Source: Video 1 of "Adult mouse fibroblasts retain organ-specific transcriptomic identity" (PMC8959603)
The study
The authors compare fibroblasts taken from different organs of adult mice, and test whether the organ a fibroblast comes from matters when it is grown together with cells of the same or another organ.

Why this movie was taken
It is one of a pair showing flat (2D) cocultures of neonatal mouse ventricular cardiomyocytes (from pups 1-3 days old) with fibroblasts from adult Col1a1-GFP mice, one video with heart fibroblasts and one with kidney fibroblasts. The caption says this one has cardiac fibroblasts, but the main text cites the two videos the other way round, so the fibroblast source is not fully certain. Fibroblasts were cultured for 3-5 days, then mixed with cardiomyocytes at a 4:1 ratio; after 24 h the medium was changed to DMEM with 2% serum and videos were recorded. Single panel, 20x magnification; it looks like transmitted light with no fluorescent marker, so the two cell types are not colour-coded. No clock or scale bar is visible, and the frame interval is not given.

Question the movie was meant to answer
Do the cells in this coculture contract, and if so, how often, where, and with what timing relative to each other?

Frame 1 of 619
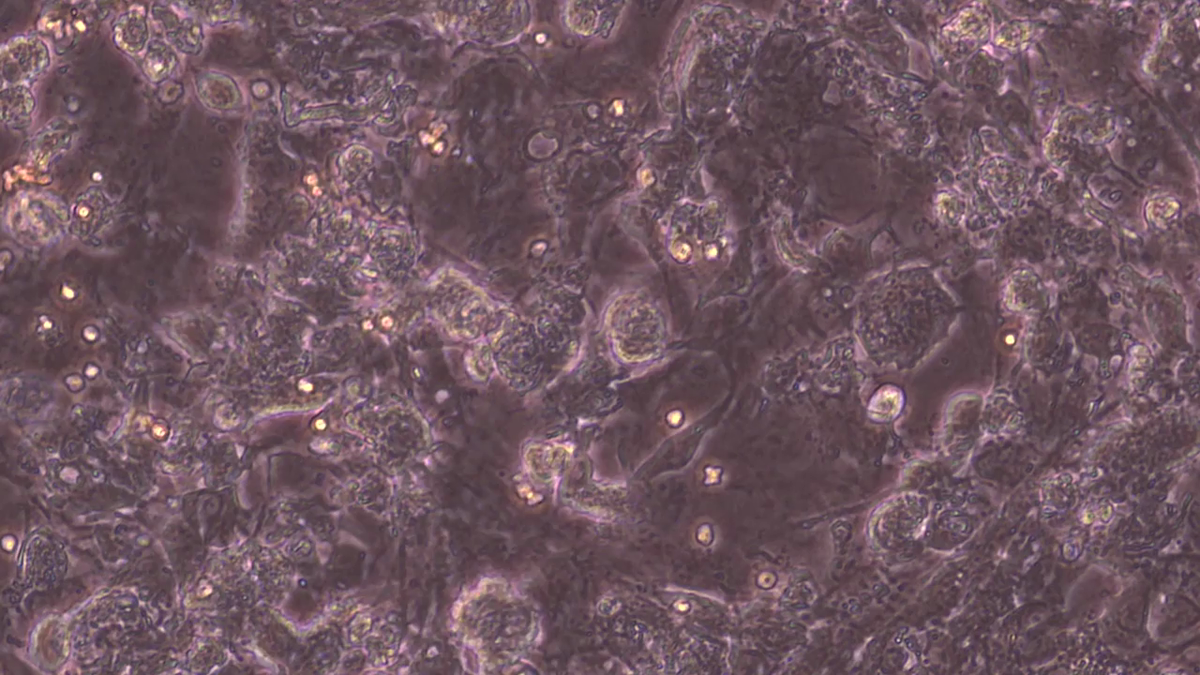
Neonatal ventricular cardiomyocytes share this dish with adult fibroblasts, probably cardiac, though the source is not certain. Each cardiomyocyte is its own motor: in such cells a depolarisation opens L-type calcium channels, the sarcoplasmic reticulum releases more calcium, and the sarcomeres shorten until calcium is pumped away again. Immature ventricular cells can also fire spontaneously, and gap junctions let one cell's action potential trigger its neighbours. Fibroblasts have no sarcomeres; they supply matrix and adhesion, can tug passively on neighbours, and in other cocultures couple electrically to myocytes, which can slow or bridge conduction. The movie therefore asks which cells beat, how often, and whether they beat together.

At this moment the culture has attached and sorted into a patchy layer. Thick, granular, phase-bright cells, single or in small clusters, are probably cardiomyocytes dense with mitochondria and myofibrils that have only partly spread. Thin, smooth, phase-dark sheets and spindle-shaped cells between them are probably fibroblasts, although without a marker shape alone cannot settle identity. Small refractile spheres are likely dead cells or fragments left from isolation. Several granular clusters touch, while others are separated by flat cells, so both direct and fibroblast-bridged coupling are possible. A single frame cannot show whether anything is contracting.

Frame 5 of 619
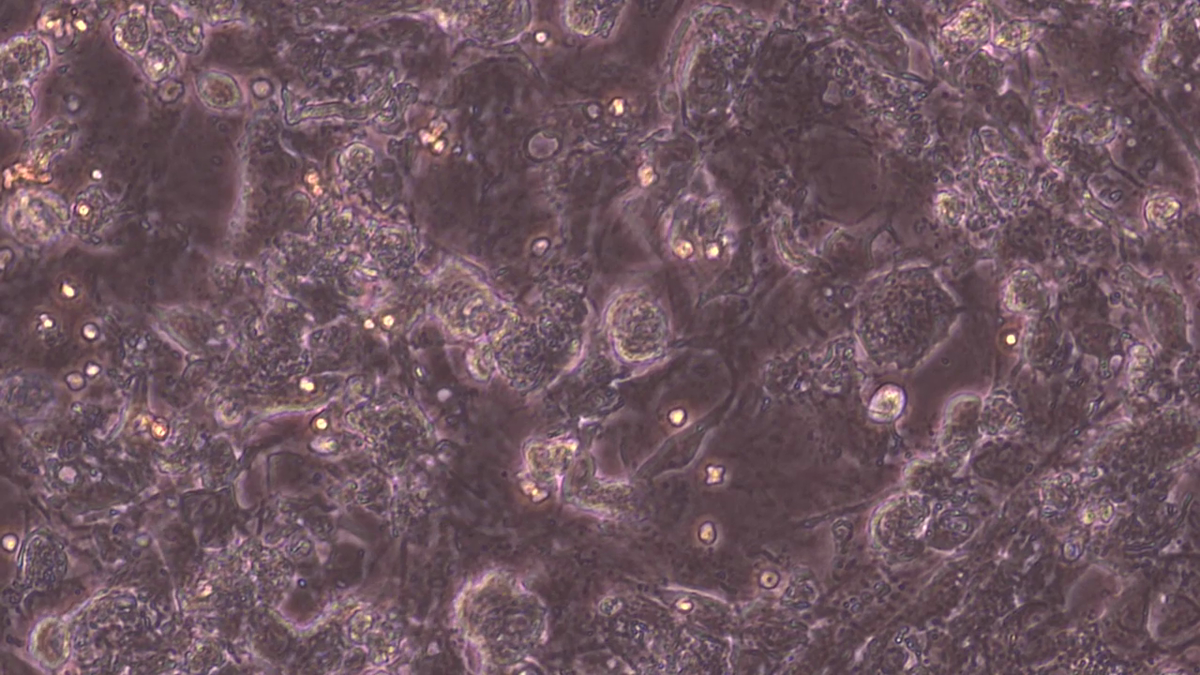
The patch of probable cardiomyocytes around the central rounded cell seems to be relaxing from a contraction just as neighbouring groups begin theirs. Between frames 1 and 5 the rounded cell, the granular cluster adjoining it and the particles on the thin cells beside them slide back together, by roughly 3% of the rounded cell's width. So fast a shared return fits sarcomeres lengthening as calcium is pumped away, with adhesions recoiling. The flat cells, probably fibroblasts, may simply be carried along, so their movement does not show that they contract or are electrically coupled.

The granular cluster above the rounded cell starts to shorten between frames 3 and 5: its outline and texture change as it moves away from the patch. A clump of granular and crescent-shaped cells beyond the flat central sheet also draws in. The large granular cell hardly moves, so this is local deformation rather than dish drift. The groups are therefore at different phases, which could mean delayed conduction or separate pacemakers; one partial cycle cannot say which.

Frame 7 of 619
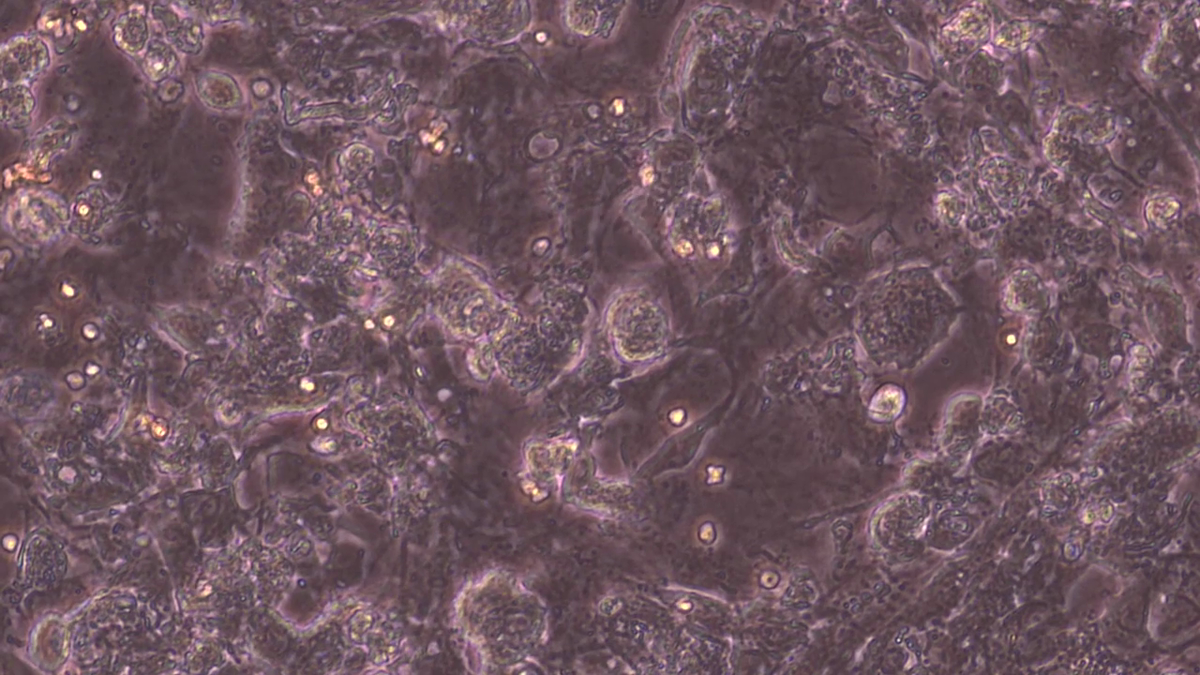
The granular cluster above the central rounded cell, probably cardiomyocytes, reaches the height of its twitch. Its upper part, smeared while moving at frame 5, now has a distinct outline and granular texture beside the bright particle, and the thin cell along its flank has narrowed. The cluster and flank pull away from the rounded cell toward the cells above, which fits myofibrils shortening and tugging on attached membranes. Some of the gain in detail is probably motion blur clearing as the movement peaks.

The central rounded cell and its adjoining cluster stay almost in place, apart from a slight pull toward the shortening cluster. They have only just relaxed, so they may be refractory as well as weakly coupled; their stillness does not show that they cannot respond. The clump beyond the flat sheet is already letting go. Neighbouring groups in this one culture are thus at different points of the contraction cycle within a few frames of each other.

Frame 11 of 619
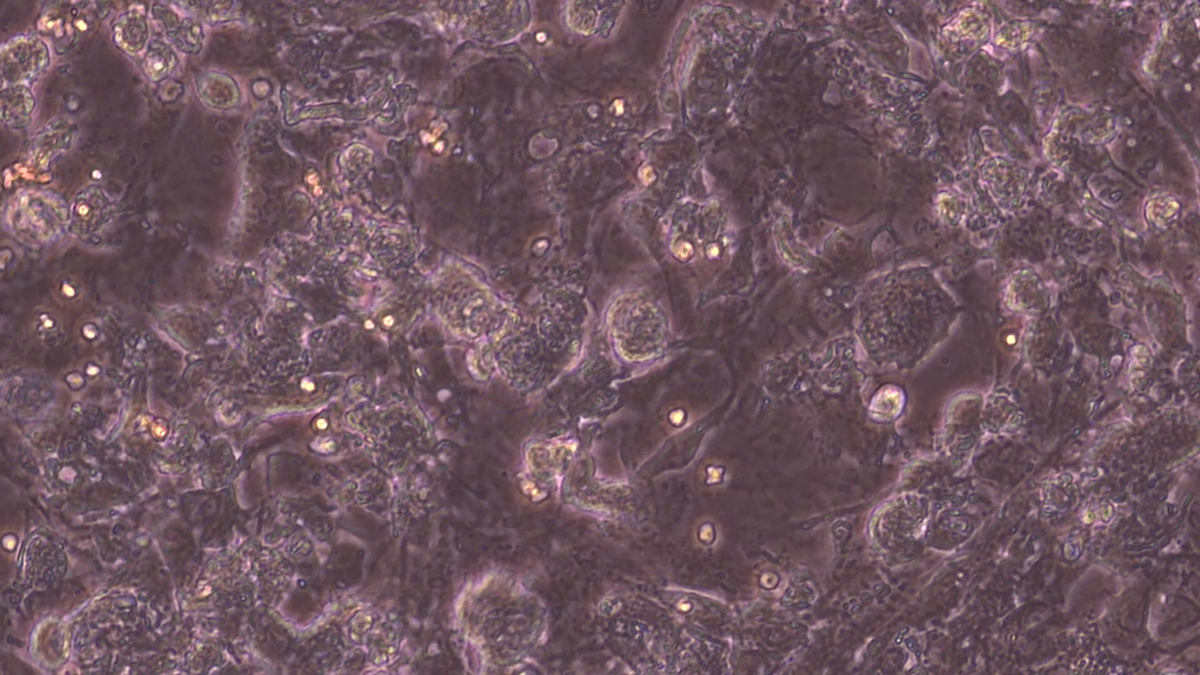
The granular cluster above the central rounded cell, probably cardiomyocytes, relaxes and so completes one twitch. From frame 7 it moves steadily back, already part of the way by frame 9 and nearly at rest by frame 11; the distinct outline of its upper part softens, and the thin, smooth cell along its flank broadens again. That fits myofibrils lengthening as calcium returns to the sarcoplasmic reticulum, with the stretched flank recoiling passively. The brief, pulled-in shape of frame 7 is therefore probably the shortened state, and the shape seen before and after it the relaxed one.

The two bright particles at the cluster's lower edge move less than its upper part, so most of the deformation is there and in the flank. The central rounded cell and the cluster adjoining it drift back slightly as that pull is released, without a contraction of their own. The large granular cell across the flat sheet stays still. Without a repeat, no rate can be given.

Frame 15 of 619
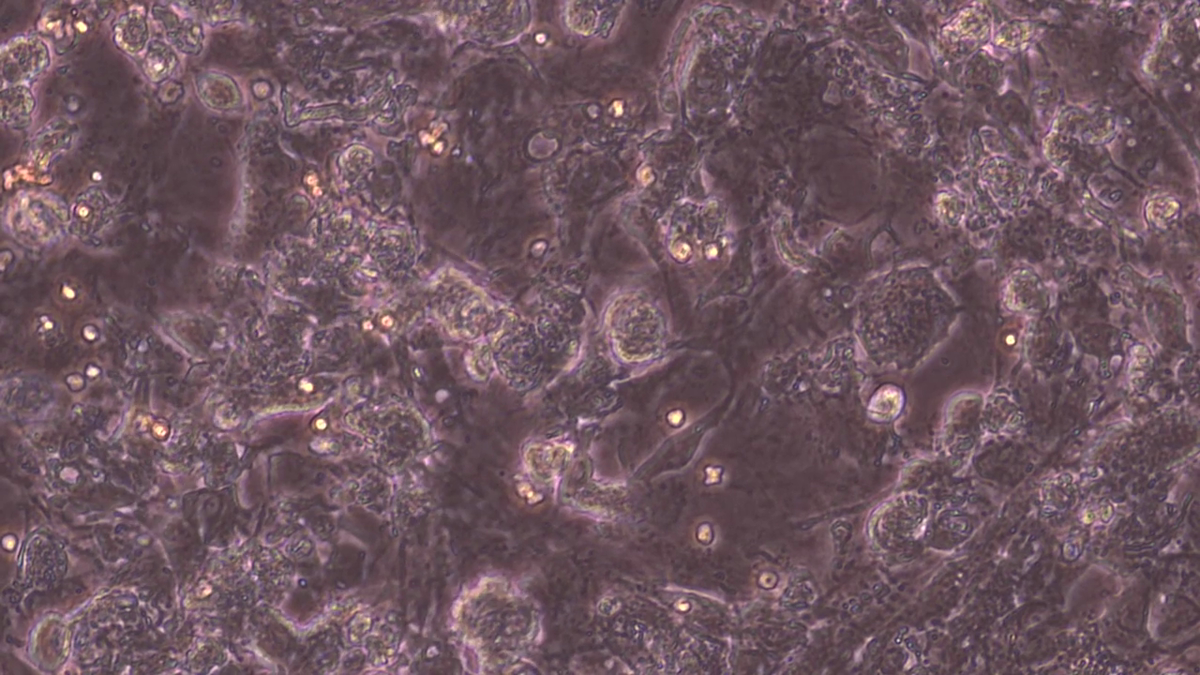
The patch of probable cardiomyocytes around the central rounded cell contracts again. It had relaxed between frames 1 and 5, and now the rounded cell, the cluster adjoining it and the granular cells further along shorten together, reaching their full excursion near frame 15, about 14 frames after the contracted state at the start. The cluster's upper edge smears as it moves and then gains a crisp, bright rim. Cells on both sides of the patch move inward toward a common zone, as expected of many myocytes shortening at once rather than of stage drift.

Particles and flat cells on the central sheet shift toward the patch by less than the granular cells do, so the flat cells, probably fibroblasts, are probably stretched passively. The large granular cell and the clump beyond the sheet hardly move. The cluster with two bright particles is tugged slightly toward the patch but does not shorten, although it twitched at frame 7. It has missed or not yet answered this beat, which could mean weak coupling, a conduction delay or a separate pacemaker.

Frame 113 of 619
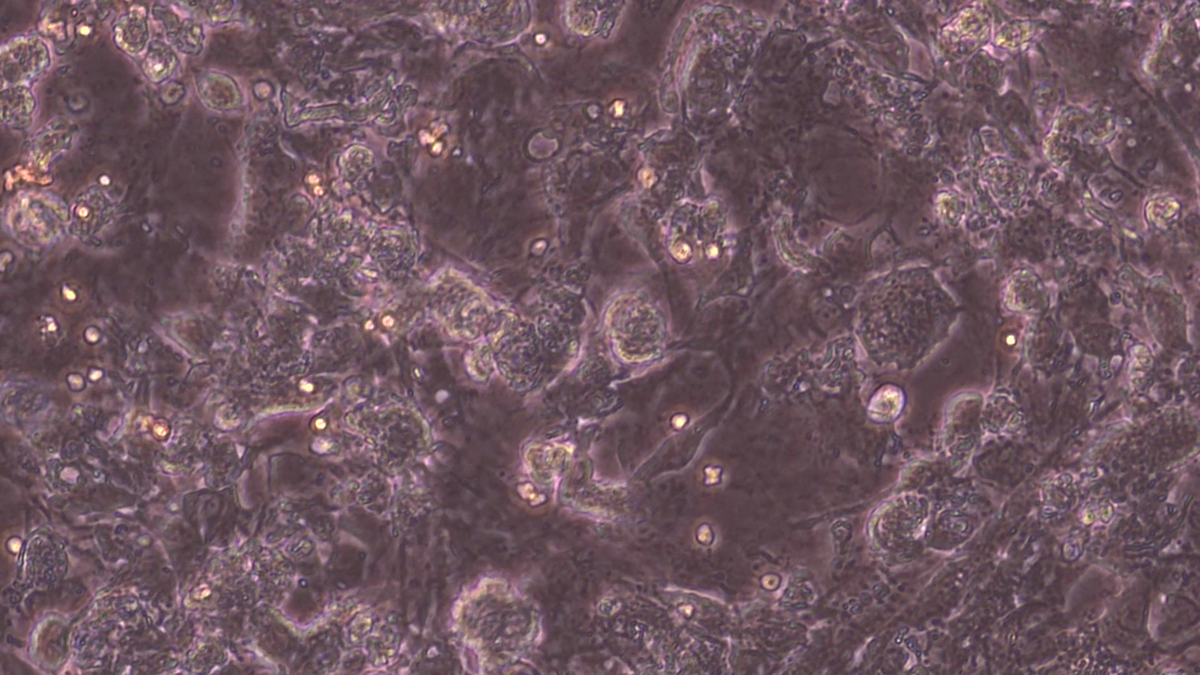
The main patch of probable cardiomyocytes beats rhythmically. After frame 15 it contracts seven more times, close to every 14 frames, and frame 113 catches the peak of the latest beat. Its granular cells and rims move in, then return to the same arrangement each time, as calcium release and reuptake would shorten and relax the sarcomeres. The rounded cell, the adjoining cluster and granular cells further along peak together within about two frames, so excitation probably spreads through the patch faster than the movie can resolve.

Other groups keep different counts. The cluster above the rounded cell twitches only three times, near frames 35, 55 and 77, soon after a patch beat, while the remaining patch beats leave it merely tugged. The clump beyond the flat sheet also fires three times, about 30 frames apart. Dropped responses across a poorly coupled border, or separate pacemakers, could both produce this.

The same contacts remain, so adhesions and matrix recoil elastically. Several loose particles drift slowly in a common direction, probably carried by the medium, too slowly to explain the beat-by-beat shifts.

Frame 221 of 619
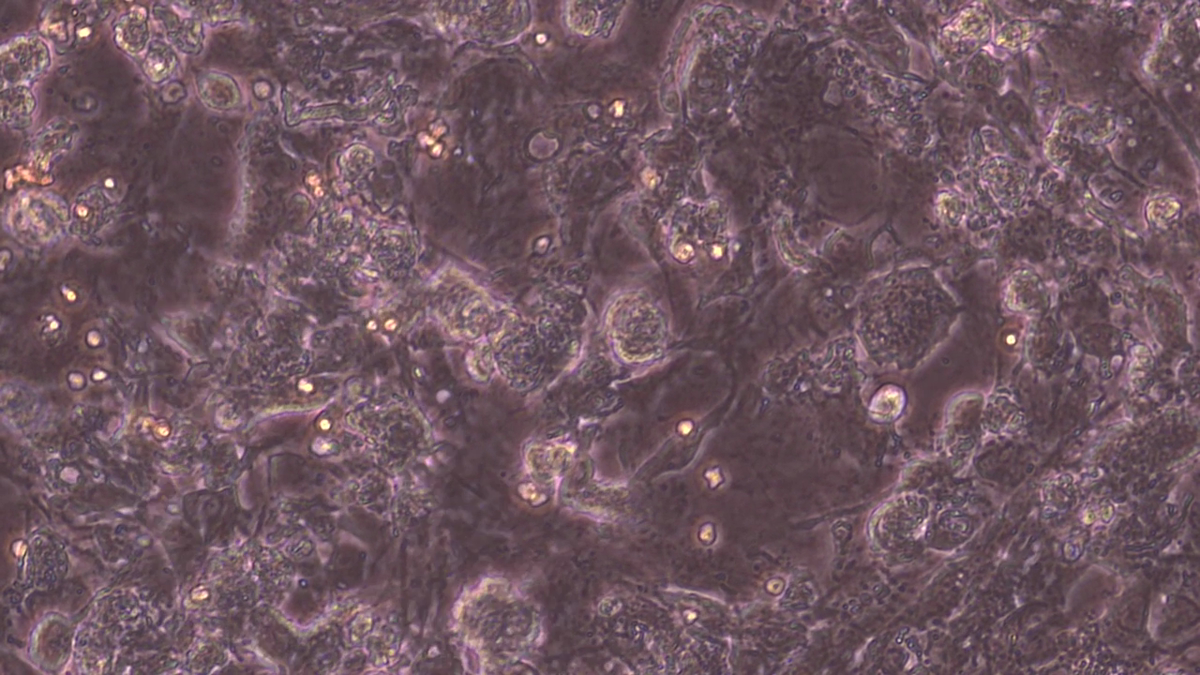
The main patch of probable cardiomyocytes keeps its rhythm: seven more contractions, 12 to 16 frames apart, and an eighth under way at frame 221. The upper edge of the cluster adjoining the central rounded cell smears as each beat begins, sharpens, holds through a rest, then smears again. Such even spacing points to a stable pacemaker somewhere in or near the patch. Granular cells across the patch move within the same one or two frames, which favours electrical coupling, directly or through flat cells, although a shared mechanical pull could add to it. No leading cell is resolved.

The cluster above the rounded cell answers far less often. It twitches near frames 121, 147 and 187, each time about six to eight frames after a patch peak, and is otherwise only tugged. This resembles intermittent conduction block, but a slow pacemaker of its own is also possible. The clump beyond the flat sheet likewise fires three times.

Borders and flat sheets are unchanged, so repeated loading has neither visibly detached nor remodelled the layer. Only loose particles have drifted further.

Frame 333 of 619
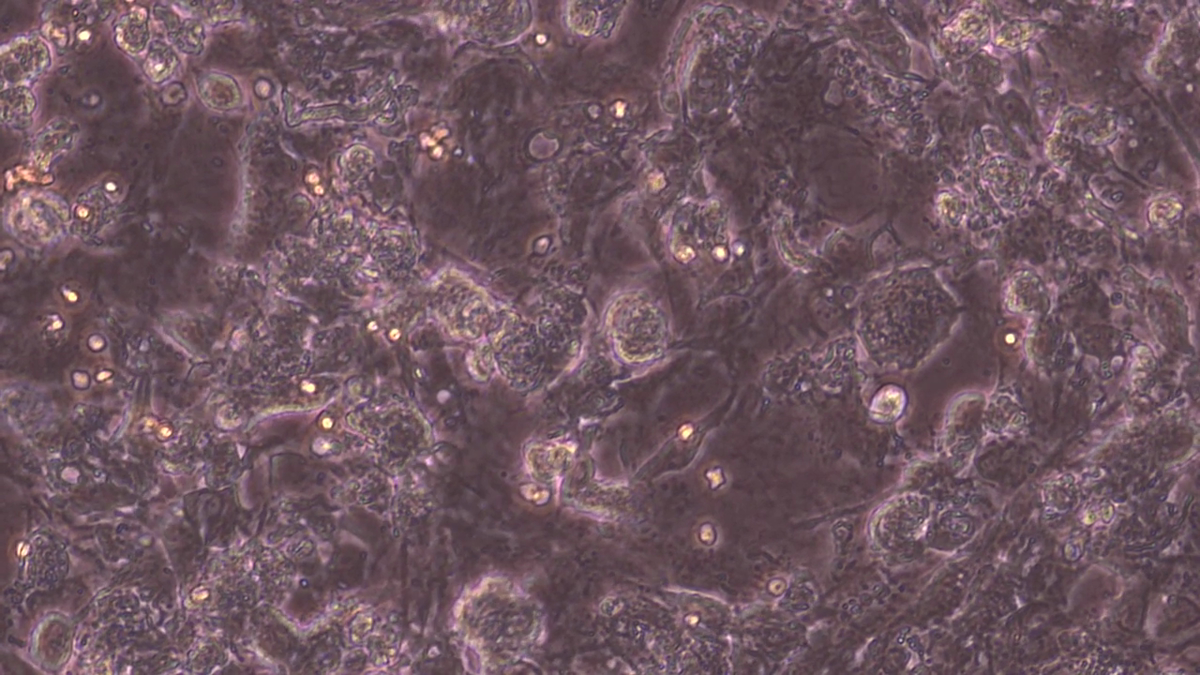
More of the culture is now beating in step. The main patch of probable cardiomyocytes contracts eight more times after the beat in progress at frame 221, mostly 12 to 18 frames apart, and frame 333 shows it at the peak of one. The cluster beside the central rounded cell, the wedge-shaped cell and the rounded granular cell further along move together, consistent with electrical coupling or a shared pull; no leading cell can be picked out.

The cluster above the rounded cell, which had answered only occasional patch beats, now twitches six times, usually a few frames after the patch. Cells on the far side of the large granular cell, almost quiet before, start to beat at nearly the same moments. Conduction between the groups has probably become more reliable, although several pacemakers drawing into step would look similar. In other work, myocytes joined by fibroblasts can lose synchrony and regain it [PMC3123623].

The patch returns to the same borders after each beat, so its adhesions hold, and the flat, probable fibroblasts show no loss or remodelling. Loose particles have shifted slightly, probably passively.

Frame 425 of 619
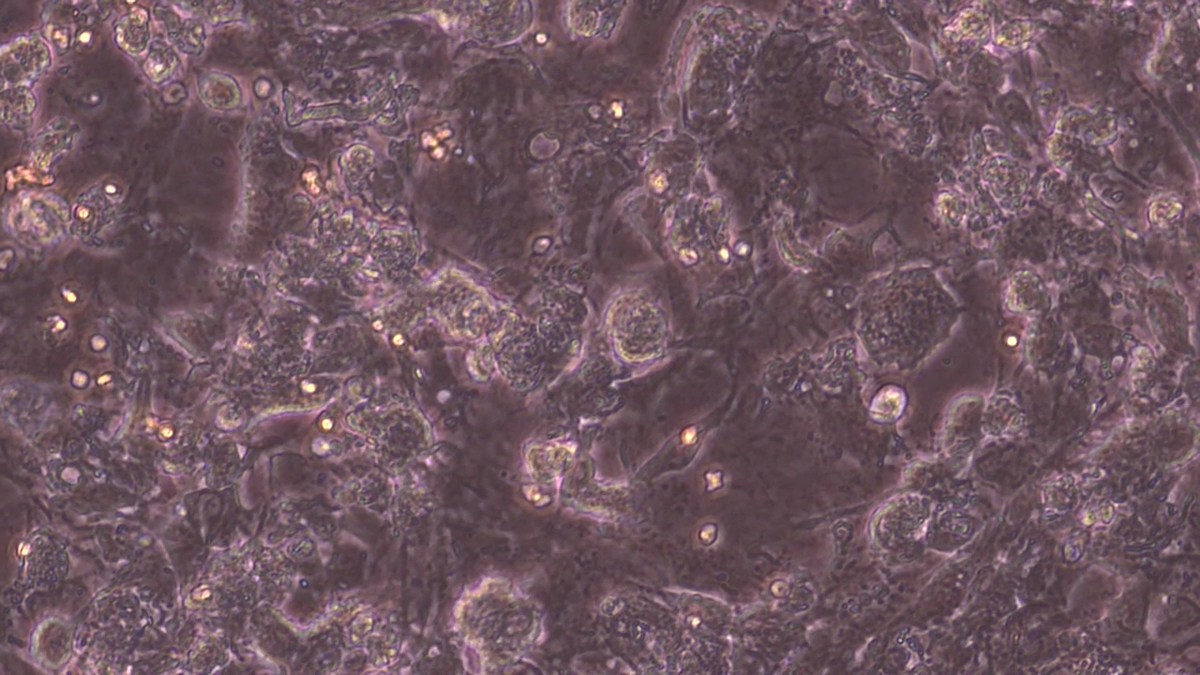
Both the main patch and the cluster above the central rounded cell are contracting at frame 425, so these two groups of probable cardiomyocytes are nearly in step. The cluster adjoining the rounded cell starts to move by about frame 423 and the upper cluster follows within about two frames: its upper part gains a distinct outline beside the bright particle and its thin flank narrows, the shortened shape seen at frame 7. A short, consistent lag fits excitation crossing slowly from the patch into the cluster, although the patch's pull could also help to trigger it.

Since frame 333 the patch has completed five beats, with intervals stretching to 14 to 18 frames, somewhat slower and less even than the earlier rhythm. The upper cluster answered all but the last of these, the one near frame 415, when it was only tugged. A single missed response amid regular following looks like occasional conduction block.

Between beats both groups return to their previous outlines, so adhesions recoil elastically. Cell borders and flat sheets are otherwise unchanged, and several loose particles have shifted, probably passively.

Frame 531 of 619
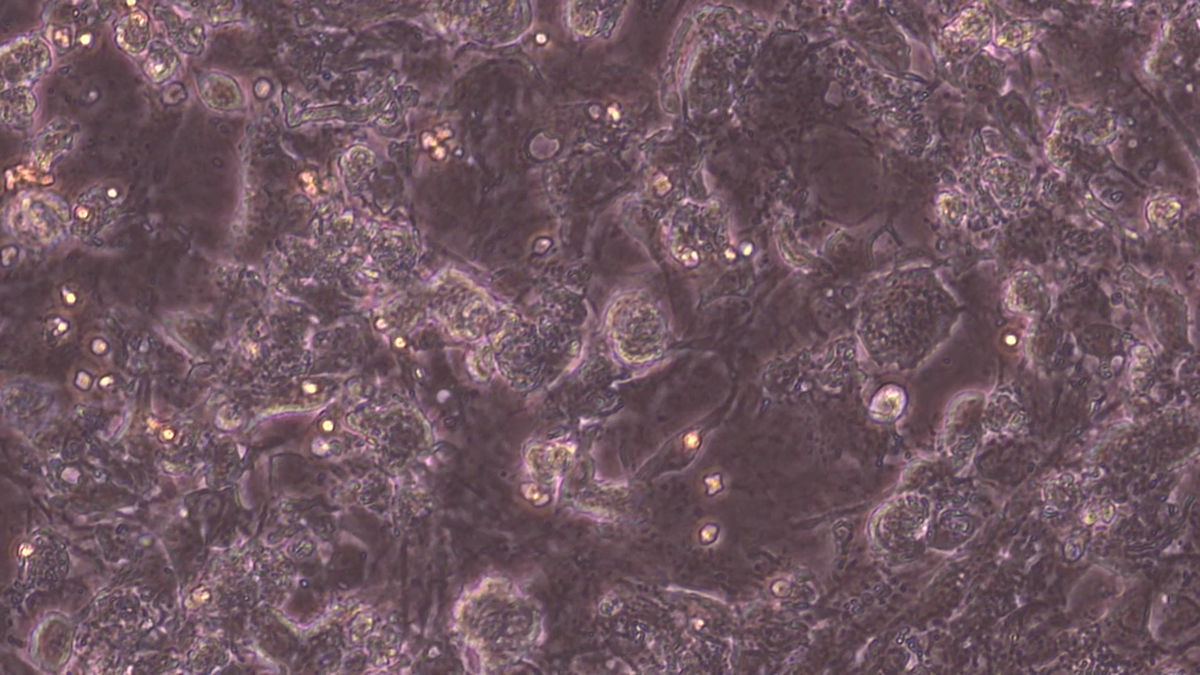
The main patch of probable cardiomyocytes is at the peak of a contraction, while the cluster above the central rounded cell is relaxed and only tugged toward it. The wedge-shaped cell, the rounded cell and the adjoining cluster move in together by the same small distance as in earlier beats. The upper cluster, crisp and shortened at frame 425, is smooth again with a broad flank, so its twitches relax fully rather than passing into contracture.

Over this interval the patch beat is less regular. Intervals lengthen to 18 to 20 frames, then a beat near frame 519 comes only about 8 frames after the last and is weaker in several regions, like a premature beat fired before full recovery. The upper cluster follows most patch beats by a few frames but has no response to the early one, as expected if it was still refractory. The clump beyond the flat sheet falls silent for about 40 frames between beats near 477 and 517.

The flat, probable fibroblasts keep their outlines and contacts, with no visible detachment or remodelling. Loose particles drift slightly.

